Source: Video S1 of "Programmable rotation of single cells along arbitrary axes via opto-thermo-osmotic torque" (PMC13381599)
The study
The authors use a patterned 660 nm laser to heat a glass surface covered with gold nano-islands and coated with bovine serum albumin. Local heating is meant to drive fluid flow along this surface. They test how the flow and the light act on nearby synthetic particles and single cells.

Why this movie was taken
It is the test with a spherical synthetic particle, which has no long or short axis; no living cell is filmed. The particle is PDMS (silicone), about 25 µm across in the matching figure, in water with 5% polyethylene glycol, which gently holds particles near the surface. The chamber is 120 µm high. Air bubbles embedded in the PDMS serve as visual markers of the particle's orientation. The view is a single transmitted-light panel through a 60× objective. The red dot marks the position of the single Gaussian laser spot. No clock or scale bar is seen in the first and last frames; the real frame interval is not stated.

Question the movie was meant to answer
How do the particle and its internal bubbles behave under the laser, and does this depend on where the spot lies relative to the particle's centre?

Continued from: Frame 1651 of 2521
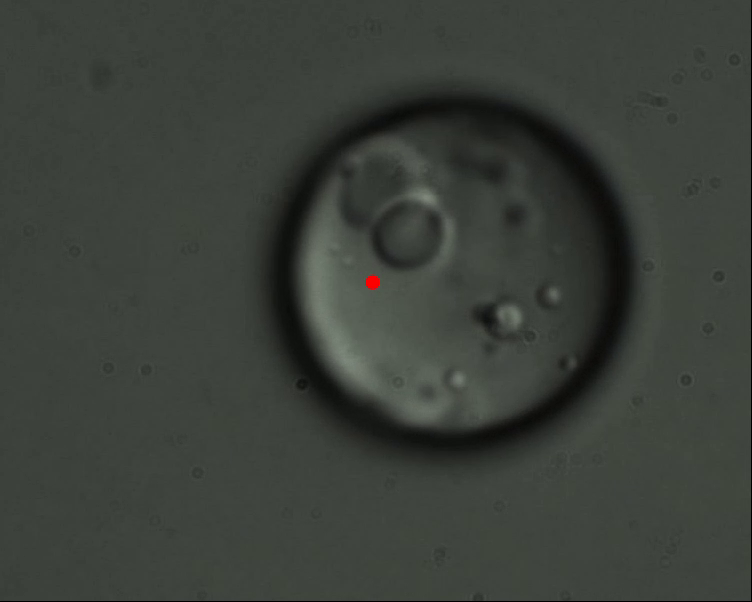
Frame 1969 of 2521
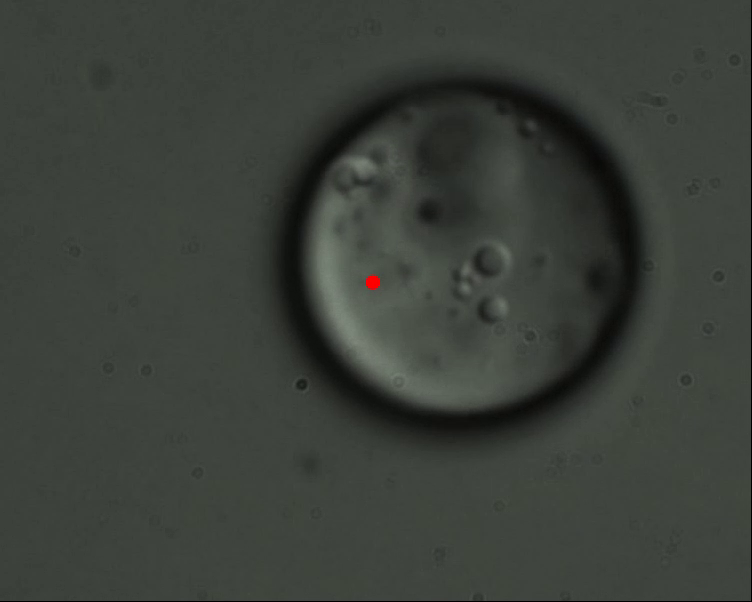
The sphere is rolling steadily again, about an axis that has followed the spot's latest bearing, so the prediction holds in a third geometry. Sharp bubbles on both sides of the centre travel toward the spot side along paths within roughly 10–15° of the centre-to-spot line. The large pair reaches that side, blurs and slides back at another depth, while fresh clusters enter from the opposite rim. In total the sphere turns by roughly 150°, not far short of half a revolution, with no halt. The slight in-plane turn noted last time does not develop into a spin.

Three spot bearings with matching rolls make the offset heating the best explanation for the torque; uneven air could not reorient the axis this way. The centre drifts only about 0.1 radius net, mostly sideways, leaving the offset near 0.55, so the sphere again slips, probably on a thin sheared film. A small free particle wanders nearby and changes focus, perhaps in circulating flow, but its path is too irregular to show direction. The centred test is still missing.

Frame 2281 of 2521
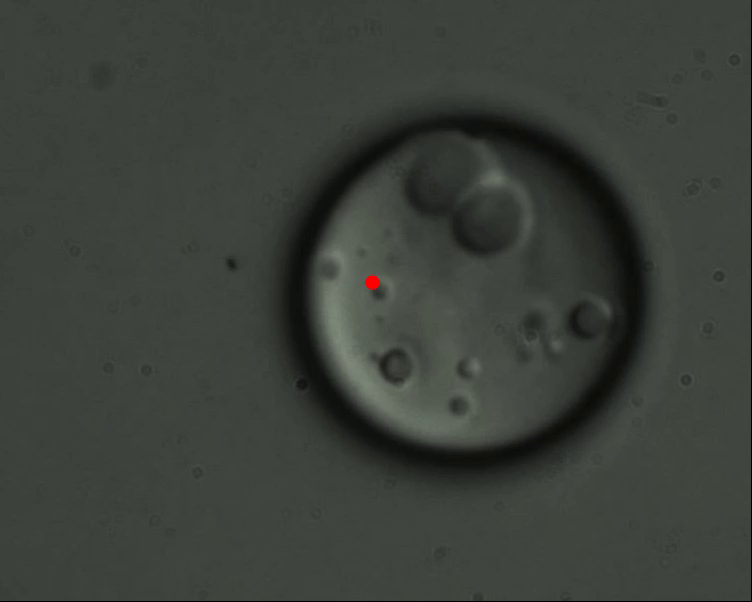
The sphere keeps rolling about the axis set by the third spot position, so the offset heating still supplies a steady torque. A focused bubble from the far rim crosses well onto the spot side, with others following, while the bubbles that began near the centre reach that side, blur and stall as they turn over. The total is roughly 140–150°, without a halt.

Late in the interval (near frame 2236) the whole bubble constellation returns almost exactly to that of the very first frame, turned about 25° in plane. The air is therefore arranged alike at both moments, yet the sphere now rolls in nearly the opposite direction relative to its own bubbles. Uneven air cannot choose the direction; the spot, whose bearing has changed by about 150°, can. The large pair first slides away from the spot out of focus, then sharpens and edges back, moving little because it lies near one end of the roll axis.

Rolling without slip would carry the centre about 2.5 radii along the spot line; instead it drifts gradually about 0.2 radius, nearly all sideways. The offset stays near 0.55 while the bearing swings by roughly 20°. The sphere is therefore still slipping, probably on a sheared film. Flow direction and the centred case remain unresolved.

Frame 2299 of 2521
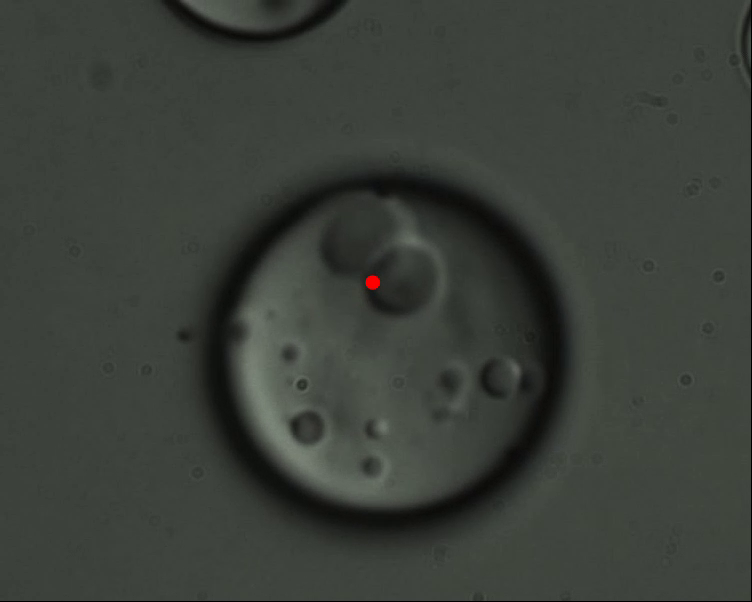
The sphere's roll fades and it is then carried as a rigid body, so a further repositioning is the best reading. At the start, focused bubbles still gain slightly on the rim toward the spot side, roughly 0.05 radius. Bubbles at every depth then travel with the rim, keeping their spacing and focus, about 0.6 radius in total.

A second sphere enters beyond the paired large bubbles, and while visible it shifts by nearly the same amount and direction as the first; another object appears at the far edge. This supports a shared stage move, as do the fixed specks. Heat attraction fits poorly: the sphere passes its closest approach and begins retreating from the spot. The small free particle wanders differently, probably with added Brownian motion.

Motion is fastest at the end, so the present offset, about 0.4 radius with the bearing turned by roughly 75°, may be a passing stage. If kept, the roll axis should turn similarly. The laser is probably off or ineffective, and the spot remains off centre.

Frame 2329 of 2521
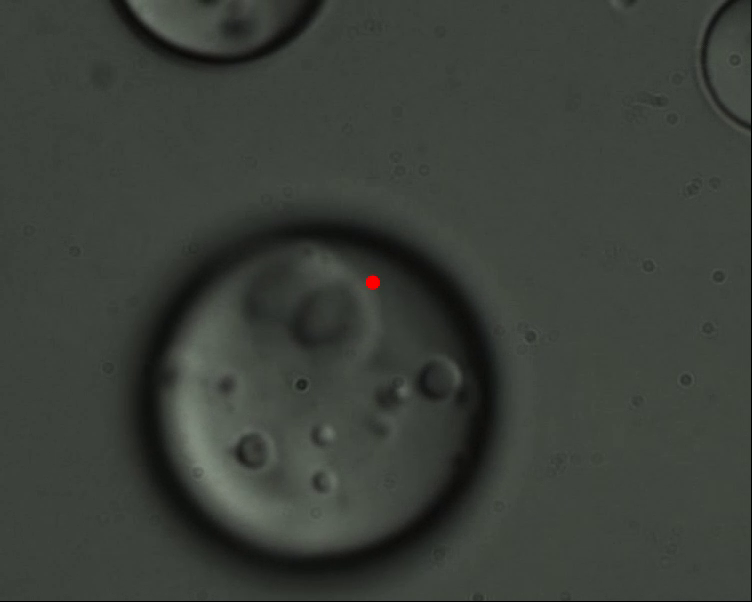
The sphere has started to roll again while also sliding away from the spot, so the laser is probably effective again. At first the sphere and both neighbours jump sideways by a similar amount, consistent with the end of a stage move. From about mid-interval the sphere parts from them: its rim retreats from the spot while its focused bubbles hardly move, so relative to the centre they shift roughly 0.2 radius toward the spot's new bearing, at two to three times the usual rolling pace. The large pair blurs and lags, as expected on turning over. A slight anticlockwise in-plane turn may be superimposed.

The neighbours' smaller displacement leaves about 0.25 radius of outward motion unexplained by the stage. Its similarity to the roll suggests brief wall traction: a wheel moving away from the spot would leave its lower face nearly still. That favours the lower face being in focus. So do the neighbours: they are smaller, yet their rims look much crisper, so if all rest on the same wall the focus lies below the middle of the large sphere. The underside is then probably dragged toward the heat, although direct outward push remains possible.

The 0.4 offset was a passing stage; it is now nearly 0.8, with the bearing turned by roughly 40°. The centred case remains untested.

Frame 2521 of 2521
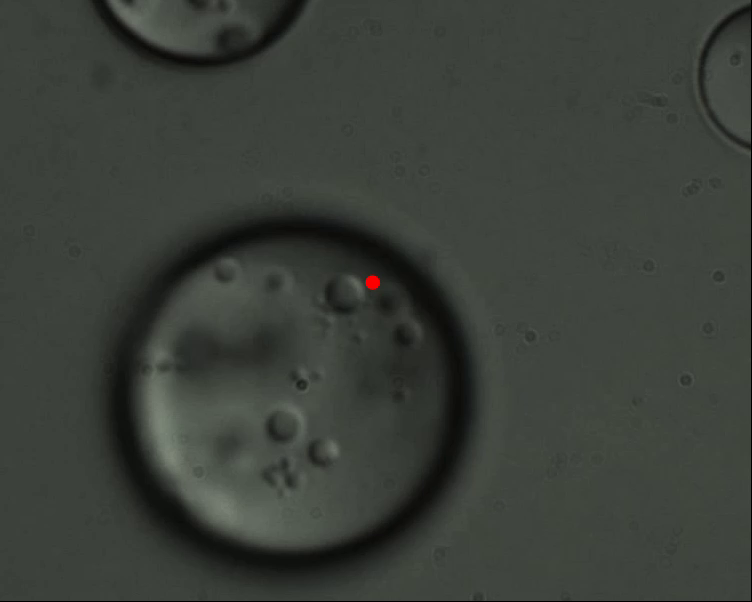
The sphere rolls without a halt about an axis matching a fourth spot bearing, so the offset heating again probably supplies the torque. A large focused bubble crosses from the far side, past the centre, to the spot side. Smaller bubbles on both sides follow nearly parallel paths, so the suspected in-plane turn does not develop into a spin. The blurred large pair slides the opposite way while fresh bubbles come into focus behind. The roll is still fast at first, then settles to the pace seen in the other geometries; the total is a quarter-turn or slightly more.

Rolling without slip would carry the centre more than 1.5 radii. It moves only about 0.16 radius: the outward slide continues for about 0.1 radius early on, then ends and partly reverses, leaving the offset slightly above 0.8. The neighbours drift in different directions, so no shared stage move explains this. The fast roll and the slide thus fade together, as expected if brief wall contact gave way to slip on a liquid film.

Across four geometries the roll axis follows the spot, with no resting orientation reached, consistent with off-centre wall flow turning a sphere that slips. Inward wall flow is now the likelier direction but was not observed directly, and the centred, torque-free case remains untested.

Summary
The system is a passive silicone sphere near a wall that is heated locally when gold nano-islands absorb laser light. The temperature gradient probably drives thermo-osmotic flow along the albumin-coated glass, shearing the sphere and turning it on a thin liquid film. With the spot off centre, the sphere rolled out of plane from frame 1 to about 700: focused bubbles crossed toward the spot while blurred ones moved oppositely. The roll faded in stages and the sphere was carried as a rigid body (721–757), probably by stage moves with the laser ineffective. Rolling resumed along new spot bearings at about 770–1590, 1650–2290 and 2311–2521, separated by similar repositioning. Each steady spell ran at roughly 40–50° per 100 frames, and the second came close to a full turn. Near frame 2236 the sphere returned to its starting face but rolled nearly the opposite way, so uneven air cannot set the direction. While rolling, the centre usually drifted only 0.1–0.25 radius per interval, so the sphere largely turned in place. Flow direction and laser switching were not shown, and real times are unknown.

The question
The movie answers this partly. It answers direction clearly: with the spot about 0.55–0.85 radius off centre, the sphere rolls about an axis roughly parallel to the wall and perpendicular to the line from its centre to the spot. Focused bubbles cross toward the spot, blur at that side and return at another depth. Four spot bearings give matching rolls, within about 10° of the spot line, and the roll even follows slow changes of bearing as the sphere drifts. A fixed background current would not turn the axis this way. Steady speed shows no clear dependence on offset: the 0.55 and 0.83 positions roll at similar rates, but laser power is unknown. The centred case was never held, so zero torque there is untested.

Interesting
1. The rolling sphere drifts mostly sideways to the spot line (319, 1585, 2281). A symmetric spot should not push it that way, so uneven heating, tilt or background flow may contribute. I am fairly sure of the drift, unsure of its cause. Tracking tracer beads with the laser on and off, at several surface sites, would test this.

2. Rolling fades almost completely before repositioning (about 680–721) without obvious back-roll. The buoyant torque is probably weak, or wall adhesion holds the orientation; a cell might likewise keep its pose once heating stops. Confidence is moderate, because switching is not shown. Recording laser state while varying polyethylene glycol would separate these explanations.

3. The last restart (2311–2361) begins with a roll two to three times faster than usual while the sphere slides away from the spot, then both fade. This could reflect transient wall traction, with the underside dragged toward the heat; smaller neighbours with crisper rims also suggest that the lower face is in focus. Outward push or leftover stage motion remain possible. Confidence is low to moderate. Repeated switching on a fixed stage, with focus height recorded, would test it. For cells, film thickness matters because it sets membrane shear.

